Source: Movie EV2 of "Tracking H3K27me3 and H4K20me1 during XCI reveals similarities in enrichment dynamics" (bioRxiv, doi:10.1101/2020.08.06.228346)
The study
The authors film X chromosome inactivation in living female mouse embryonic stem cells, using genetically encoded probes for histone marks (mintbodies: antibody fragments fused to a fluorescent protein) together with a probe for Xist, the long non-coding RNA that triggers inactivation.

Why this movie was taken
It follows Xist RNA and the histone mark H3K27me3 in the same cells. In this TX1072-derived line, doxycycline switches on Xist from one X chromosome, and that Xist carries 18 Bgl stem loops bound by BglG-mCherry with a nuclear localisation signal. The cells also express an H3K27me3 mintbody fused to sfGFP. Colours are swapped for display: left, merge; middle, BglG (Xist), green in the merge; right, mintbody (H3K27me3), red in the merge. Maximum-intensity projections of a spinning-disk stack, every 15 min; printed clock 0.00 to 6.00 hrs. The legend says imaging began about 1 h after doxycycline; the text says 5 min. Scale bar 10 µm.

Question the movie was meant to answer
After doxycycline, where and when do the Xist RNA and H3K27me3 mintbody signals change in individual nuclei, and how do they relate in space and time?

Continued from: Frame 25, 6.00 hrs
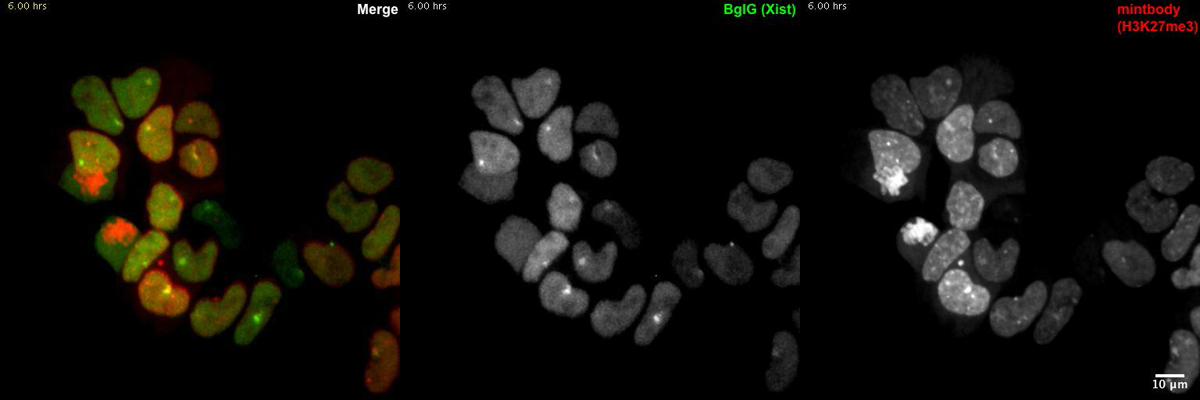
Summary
Doxycycline switches on Xist from one X. Its RNA gathers there, concentrating BglG, and is known to bring Polycomb marks, H2AK119 ubiquitin first and H3K27me3 soon after (PMC6333919); the mintbody binds the latter. At 0.00 hrs, nuclei show only free BglG and scattered mintbody speckles. The uppermost nucleus gains a compact Xist focus at 0.50 to 0.75 hrs, and three bottom-row nuclei follow between 1.00 and 2.50 hrs. More join from 2.50 to 5.50 hrs, out of step. Several foci widen into patches or streaks of 3 to 5 µm (round bottom nucleus by 3.00 hrs, small mintbody-rich nucleus at 5.00 to 5.50 hrs), probably as RNA spreads, but some contract or fade. Local mintbody enrichment over Xist is clear in the elongated bottom nucleus by 3.00 hrs, in the small nucleus by 3.50 hrs and in the round nucleus by about 4.00 hrs, and most established sites have it by 5.00 hrs. Four cells in the main group divide, with anaphase at about 2.00, 2.25 to 2.50, 3.75 and 6.00 hrs. BglG disperses at envelope breakdown and is later re-imported, while the mintbody stays on chromosomes.

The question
The movie answers much of it. Xist appears first, as one site per responding nucleus, at cell-specific times, and H3K27me3 then rises at that site. The elongated bottom nucleus shows the order best: Xist from 1.00 hrs and steady from 2.00 hrs, mintbody level with or below its surroundings until 2.00 hrs and about 1.4 times them by 3.00 hrs. In the small nucleus Xist is clear at 3.00 hrs without mintbody, which follows by 3.25 to 3.50 hrs. In the round nucleus Xist is sustained from 2.25 hrs; mintbody rises slightly at once but unmistakably only by 4.00 to 4.25 hrs. One late-responding nucleus has none half an hour after onset. The lag from sustained Xist is therefore roughly 0.5 to 2 h. Bleed-through is unlikely: a bright BglG aggregate and nuclei almost lacking mintbody show no matching mintbody signal. Pre-existing speckles, which overlap the right-hand bottom nucleus's site from the outset, projection and few cells limit certainty. The uncertain imaging start prevents exact timing from doxycycline.

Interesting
First, the probable daughters of the uppermost cell gain Xist foci after division, and the topmost carries the strongest mintbody enrichment, about twice its surroundings from 4.50 hrs, at a rather dim focus. Mark inherited from the mother's earlier Xist expression might help, but the mother's own focus showed no lasting enrichment, and a pre-existing speckle beside the locus is an alternative: in embryonic stem cells the Xist gene adjoins a large H3K27me3 domain (PMC2720958). Confidence is low; lineage tracking with DNA FISH for the Xist locus would test it.

Second, the elongated bottom nucleus loses most of its Xist focus after 4.75 hrs, yet mintbody stays raised there to 6.00 hrs, as if the mark outlasts its trigger by at least half an hour. Spread or out-of-focus RNA is an alternative. Washing out doxycycline while filming both probes would test it.

Third, the weakly BglG-expressing nucleus shows an especially distinct Xist patch, about five times the nuclear level near 3.75 to 4.00 hrs, which falls to about three times by 6.00 hrs. Low free probe probably improves contrast; the dimming could mean reduced transcription, RNA dispersal or focal drift. RNA FISH in cells sorted by BglG level would test it.

